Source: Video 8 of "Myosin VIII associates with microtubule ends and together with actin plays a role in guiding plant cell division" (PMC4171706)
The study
The authors use live imaging and genetics in the moss Physcomitrella patens, plus tobacco BY-2 cells, to ask what myosin VIII, an actin-based motor, and actin do in plant cell division. Moss protonemal cells divide without a preprophase band.

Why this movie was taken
To compare Myo8A-GFP in a dividing cell with actin intact and in one without actin filaments. Both are protonemal apical cells of a line lacking all five myosin VIII genes and expressing Myo8A fused to three GFPs. Top row: control cell, with lifeact-mCherry (LA-mCherry) labelling actin. Bottom row: a different cell in 25 µM latrunculin B (LatB), which depolymerises actin, with mCherry-tubulin labelling microtubules. Columns: Myo8A-GFP, red marker, merge (Myo8A green, marker red). The red marker differs between rows. Large globular bodies in the GFP channel are autofluorescent chloroplasts. Spinning disc confocal, maximum projections of z-stacks, one per minute, clock 0 to 24 min. Scale bars 5 µm.

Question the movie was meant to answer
Where is Myo8A-GFP during cell division, and does its distribution depend on actin?

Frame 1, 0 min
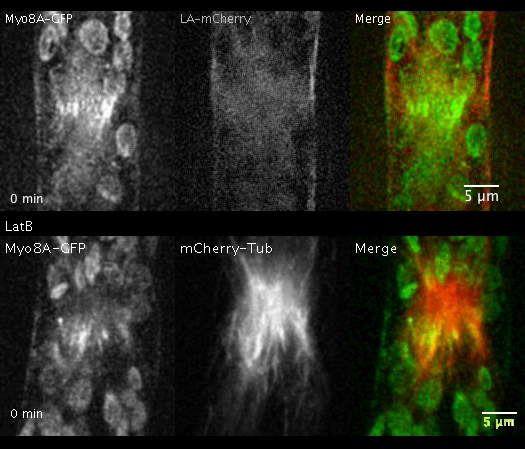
Each row shows a moss protonemal apical cell in division. Microtubules first form a spindle to separate the chromosomes, then a phragmoplast, two opposed arrays that guide vesicles to a midzone, where they fuse into a cell plate that grows out to the side walls. With no preprophase band marking the division site beforehand, something else must guide that plate. Myosin VIII, an actin motor, is a candidate for linking actin to the phragmoplast microtubules. Because Myo8A-GFP is the only class VIII myosin here, its position cannot depend on the others, and LatB tests whether it needs filaments to get there.

Both cells have already recruited Myo8A to the division apparatus. In the control, it forms a band of short streaks, parallel to the cell's long axis, across the cell middle. Lifeact is diffuse there and brighter along the cortex, so no matching actin band is detectable yet. In LatB, Myo8A lies on streaks that overlap part of a dense, splayed microtubule array, suggesting that it can associate with microtubules without actin filaments, although this row has no actin marker to confirm their loss.

The LatB cell is probably assembling its spindle, in prometaphase: its microtubules are unevenly bundled, unfocused and trail past the array into the cytoplasm, as in other moss apical cells of this study just before their spindles tidy up. Without a chromosome label the stage is inferred, and with no microtubule marker the control's is less certain.

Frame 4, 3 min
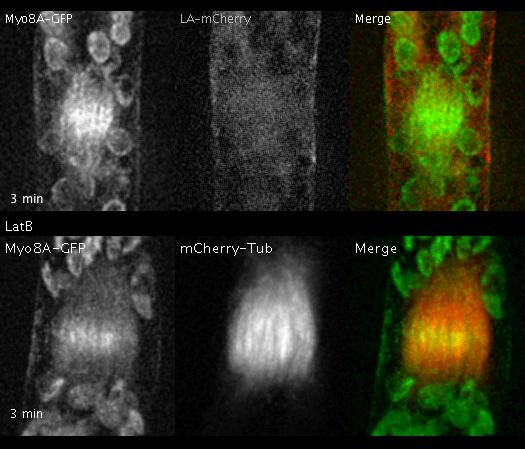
The LatB cell is organising its microtubules into an ordered, bipolar spindle. The splayed bundles of the earlier stage draw into a compact barrel of parallel microtubules, mostly within the first two minutes, probably as prometaphase gives way to metaphase. Moss metaphase spindles are barrel-shaped with loosely focused poles, like those of seed plants (PMC5371999), which fits this array, though no chromosome label confirms it.

Myo8A's uneven streaks there align into a band across the barrel's middle, where chromosomes, their attached microtubule ends and overlapping microtubules of opposite polarity would all lie. The band stays nearly in place while the array reorganizes around it. That favours recruitment by equatorial microtubules, or proteins bound to them, over transport along actin, provided LatB removed the filaments.

In the control, Myo8A likewise stays concentrated at the equator, but its streaks lengthen along the cell axis and a fainter signal extends toward both poles, probably tracing spindle microtubules. Lifeact remains diffuse, so Myo8A gathers there without a detectable matching actin structure.

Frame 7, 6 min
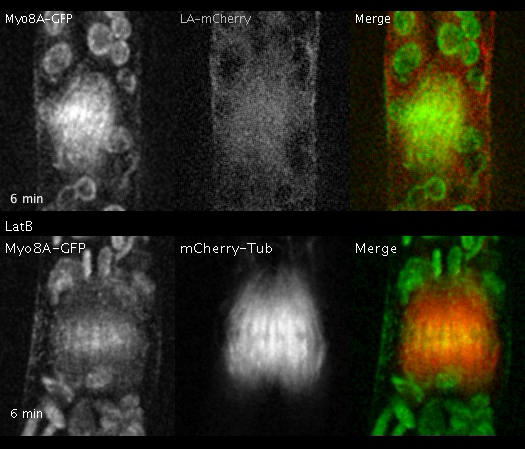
The LatB cell holds a mature bipolar spindle, probably at metaphase, waiting for its chromosomes to finish aligning. The barrel's outline broadens by about a tenth, but its dense core is widest at 5 min and has begun to narrow again by 6 min. The poles become broader and blunter, and one looks concave, perhaps because loosely gathered microtubule bundles end separately, though a chloroplast sits there too. Slight dark gaps begin to interrupt the bright fibres at the equator, where unlabelled chromosomes probably exclude microtubules.

Myo8A remains in the equatorial part of the LatB array, in streaks parallel to the microtubules, but its band becomes fainter and more even. The motor may be spreading along more spindle fibres; bleaching or partial loss could also dim it. Its retention suggests that equatorial anchoring does not require intact actin filaments.

In the control, Myo8A also spreads sideways and fills a rounder, barrel-shaped region, still brightest near the equator, as expected if it coats a comparable spindle. Lifeact stays diffuse among the chloroplasts, with no distinct actin band.

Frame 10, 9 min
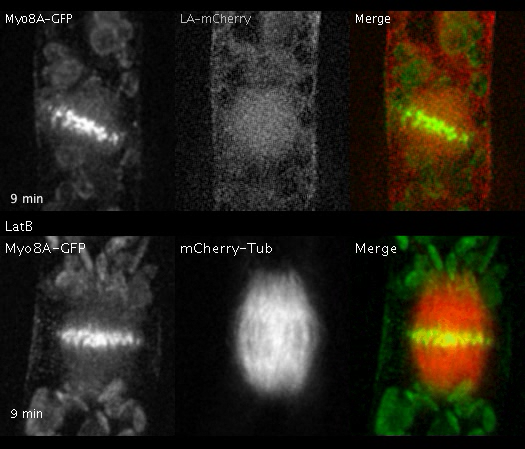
Both cells now condense Myo8A from a broad zone into a narrow equatorial line, as the LatB cell probably passes from metaphase into anaphase. In the control, short axial streaks sharpen at 7 min, become compact bars by 8 min and form a tilted row of puncta by 9 min, while signal toward the poles falls. LatB follows closely: its band narrows from about 4.5 to 2.5 µm, mostly after 7 min. The motor probably concentrates where antiparallel microtubules overlap, the zone that MAP65 crosslinks to keep the phragmoplast bipolar (PMC5371999). Vesicle association is also possible.

Dark patches cut the LatB spindle's equator most clearly at 8 min, probably aligned chromosomes excluding microtubules. By 9 min they are gone and the array is longer, from about 11 to 15 µm across the interval, and narrower, from about 12 to 10 µm, as expected when chromosomes leave the equator and the spindle elongates.

The control's Myo8A row also swings, from nearly transverse at 7 min to roughly 20 to 25 degrees off by 9 min, so its midzone apparently turns as it forms, while LatB's stays almost level. Lifeact shows a diffuse central haze but no line matching Myo8A. Together with LatB, this suggests that intact actin filaments are unnecessary for midzone focusing; one cell per condition cannot link the control's tilt to actin.

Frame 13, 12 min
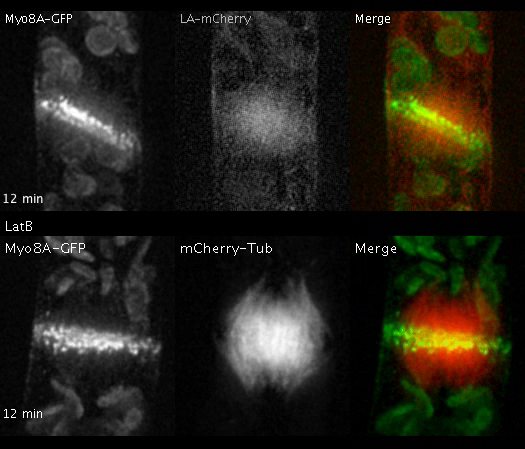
Both cells now appear to be building a phragmoplast, and Myo8A spreads along the division plane to the side walls. In LatB, the microtubule array loses density at its poles, which become notched, probably around re-forming daughter nuclei. It shortens by nearly a third and widens by about an eighth, mostly after 10 min, and its microtubules become densest near the equator, marking the switch from anaphase spindle to phragmoplast.

Myo8A outpaces this expansion: scattered puncta appear beyond the LatB band at 10 min, reach one wall by 11 min and nearly span the cell by 12 min, well past the dense microtubules. It may ride sparse peripheral microtubules, a few of which arc outside the dense array, or be recruited separately at the cortex, so reaching the wall apparently does not require intact actin. In another apical cell of this study, without LatB, equatorial cortical puncta were present earlier, at the spindle stage, so cortical loading might be later here; one cell each cannot show that.

The control band follows similar timing, with puncta near the wall by 10 min, and stays oblique. Lifeact's central haze comes to stand out more strongly from the daughter cytoplasm, which dims, perhaps as phragmoplast actin, but still forms no matching line.

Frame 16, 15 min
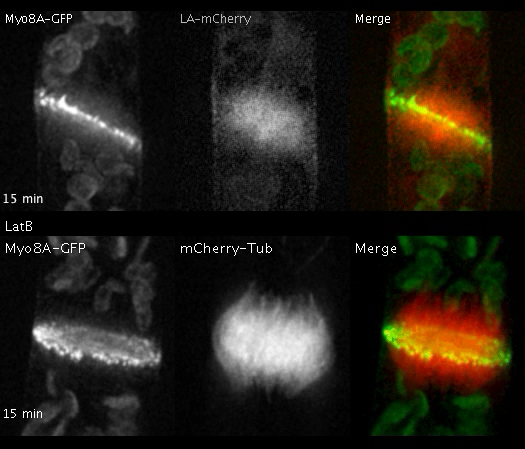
Both phragmoplasts are expanding toward the side walls, and Myo8A is probably marking the midzone together with the cortical zone where the plate will attach. In LatB, the microtubule array widens steadily by about a quarter, to roughly 15 µm, while its length along the cell axis hardly changes, nearly catching up with the Myo8A that reached the wall first. From 14 min, Myo8A there resolves into a tilted disc, with a smooth, paler interior and a bright punctate rim reaching the walls. The interior probably reflects motor at the midzone or young cell plate, and the rim motor at the growing edge or cortex. Such a rim without intact actin strengthens the case for recruitment independent of filaments.

In the control, Myo8A tightens into a thin oblique line with puncta near the walls, perhaps the same kind of disc seen edge-on, so its sharper focus need not reflect actin. Lifeact brightens and elongates along this tilt, suggesting that actin is gathering in the phragmoplast; in another moss apical cell of this study, lifeact and tubulin together show a similarly broad actin band across the phragmoplast's equator. Free probe in dense cytoplasm could still contribute here.

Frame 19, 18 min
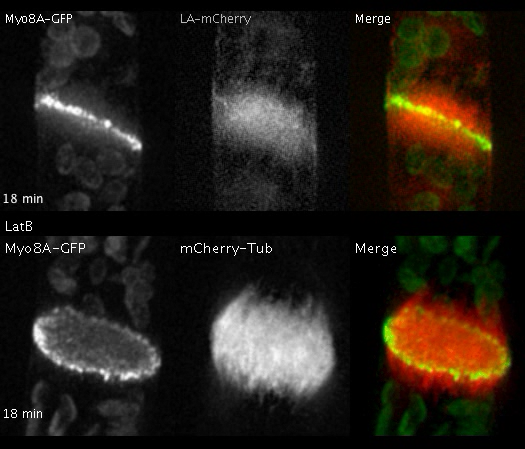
In the LatB cell, the division plane is probably swinging within the side walls. The Myo8A disc opens steadily into an ellipse whose short axis roughly doubles, while its two lateral ends stay at the walls and the microtubule array widens by only about a seventh. This fits tilting about the line between those ends, with the front and back of the rim sliding opposite ways along the cell; growth of an already tilted disc toward the front and back walls, or bending of the plate, could contribute. The array also skews, as if microtubules turn with the disc, so the plate is apparently not yet firmly fixed. Such opening does not need LatB: in another apical cell of this study, imaged without the drug, the Myo8A disc opens in the same way over a similar stage.

Myo8A's coarse puncta thin into a nearly continuous rim and the interior pales, partly because the disc is seen more face-on. Motor therefore persists at the edge without intact actin.

In the control, Myo8A stays edge-on at a nearly steady angle and its puncta merge into a smoother line. Lifeact broadens along that plane to both walls, consistent with phragmoplast expansion. Whether actin steadies the plate cannot be judged from these cells, and oblique cross walls are normal in moss caulonemal cells (PMC7796084).

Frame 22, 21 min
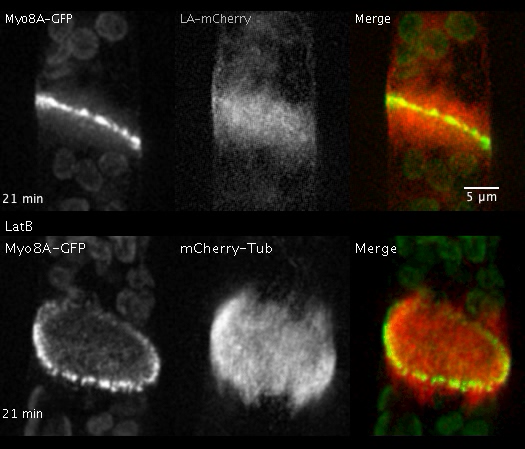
The LatB phragmoplast is probably entering its late, ring-like stage, losing microtubules from the centre while keeping them at the edge. The middle of the array dims by more than a quarter and becomes mottled, and its pole-facing notches deepen, while crescents along both side walls brighten. In plant phragmoplasts generally, microtubules disassemble where the plate has formed and survive at its growing margin. The plate itself is unlabelled, however, and seeing a ring from the side would also brighten its edges.

Myo8A stays on the rim alongside these edge microtubules as its interior signal pales further, consistent with motor held at the margin or cortex. The ellipse's short axis grows by roughly another third, but more slowly by the last minute, so the apparent tilting may be settling as the edge meets the walls.

In the control, Myo8A remains a wall-to-wall oblique line that now bows slightly. Because that disc is seen edge-on in a projection, front and back of a ring would overlap as a continuous line, so an interior emptying like LatB's would be hidden. Lifeact flattens into a more even band of nearly unchanged overall brightness, filling the region around the plane to both walls, so actin is not visibly disassembling there.

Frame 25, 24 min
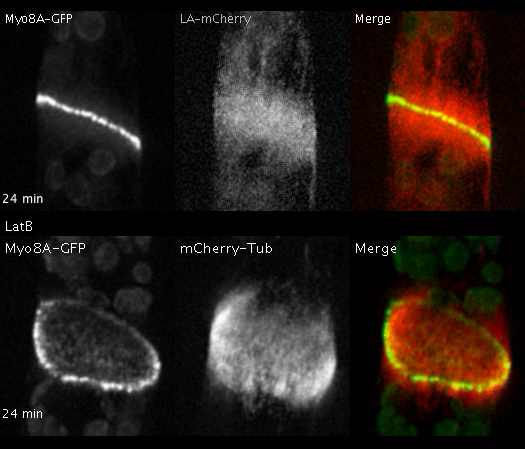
Both cells appear to be settling into late cytokinesis, with Myo8A held along the division plane or its margin. In LatB, the Myo8A ellipse barely changes size or angle, so the swing has essentially stopped, probably because the plate's margin has met the walls. The rim thins and smooths, with faint puncta remaining inside. Microtubules keep thinning through the middle and toward the poles, while dense crescents persist beside the rim's two lateral ends, consistent with a phragmoplast that is still disassembling.

In the control, Myo8A tightens into a thinner, more even line as its surrounding haze fades, probably as motor away from the plane is lost or concentrates there. An edge-on ring would look the same, so this line does not show that motor fills the plate; in other moss cells of this study without LatB, late Myo8A is mostly at the edge. Lifeact spreads from the plane into both daughters, with strands along the cortex and through the cytoplasm of one, so interphase-like actin may be returning.

Myo8A thus reaches the midzone and the side walls in both cells, and the LatB rim shows it at the margin, apparently without needing filaments, although LatB's effect is unverified here and each condition is one cell.

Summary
In moss protonemal cells, a spindle gives way to a phragmoplast, whose opposed microtubules guide vesicles to a midzone that grows outward as a cell plate. The LatB array tidied from a splayed, probably prometaphase state into a barrel-shaped spindle by 2–3 min, showed dark equatorial patches, probably aligned chromosomes, most clearly at 8 min, then lengthened and narrowed by 9 min, as in anaphase. At 0–6 min Myo8A occupied the equator as streaks along the cell axis. Over 7–9 min it condensed into a narrow line in both cells, probably where antiparallel microtubules overlap, and the control's line turned oblique. By 12 min, as the LatB array became a phragmoplast, Myo8A had spread as puncta to or near the side walls, in LatB beyond the dense microtubules. That array then widened toward the walls until about 18 min. From about 19–21 min it thinned centrally while its edges brightened, as expected of a late, ring-like phragmoplast.

The LatB Myo8A became a disc with a strong rim, which apparently tilted until about 21 min and then settled. In the control it tightened into an oblique, wall-to-wall line, probably a similar disc or ring seen edge-on, inside a broad lifeact haze that spread from 12 to 24 min. Neither chromosomes nor plate were labelled, so stages and plate completion are inferred.

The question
Myo8A is at the equator of the spindle (0–6 min), then at the midzone of the late spindle and young phragmoplast (9–12 min), and later reaches the walls, forming a rim in LatB and an edge-on line in the control (18–24 min). In LatB it still overlaps equatorial microtubules (6, 12 min) and forms a persistent rim (18, 24 min), so actin filaments are apparently unnecessary for recruitment, midzone focusing or reaching the cortex.

The movie answers the location clearly and actin dependence partly. Actin loss is unverified in the LatB cell, there is one cell per condition, and viewing angles differ. Finer effects on amount, timing, rim-to-interior distribution or plate orientation therefore cannot be judged, nor can any role for actin in guidance be excluded.

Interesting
1. Myo8A reaches the wall before the dense microtubules (LatB, 10–12 min). It could mark a cortical division site or ride sparse peripheral microtubules. In another apical cell of the study, without LatB, equatorial cortical puncta were already present at the spindle stage, which favours a cortical site and raises the possibility that actin speeds its loading. The lead is clear; the mechanism and any delay are uncertain. Imaging the cortex of many cells with brighter tubulin, with and without LatB, then briefly depolymerising microtubules, would separate these.

2. The LatB disc appears to swing between 15 and 21 min while its lateral ends stay at the walls. A disc in an actin-intact cell of the study opens similarly, and this control's midzone turned by about 20 degrees at 7–9 min, so turning is probably part of normal division here; oblique walls are usual in caulonema (PMC7796084). Confidence is moderate for tilting and very low for an actin effect. Three-dimensional time-lapse of many control and LatB cells with a plate membrane dye would test whether LatB changes the extent or timing.

3. Myo8A is equatorial before an obvious phragmoplast forms (0–6 min). It may bind spindle microtubules near the chromosomes, or partners there, and be inherited by the phragmoplast. Confidence is moderate, because stage is inferred, though another apical cell of the study with labelled microtubules follows the same course. Co-imaging with histone and MAP65 markers, then removing MAP65 or truncating the motor's tail, would test this.

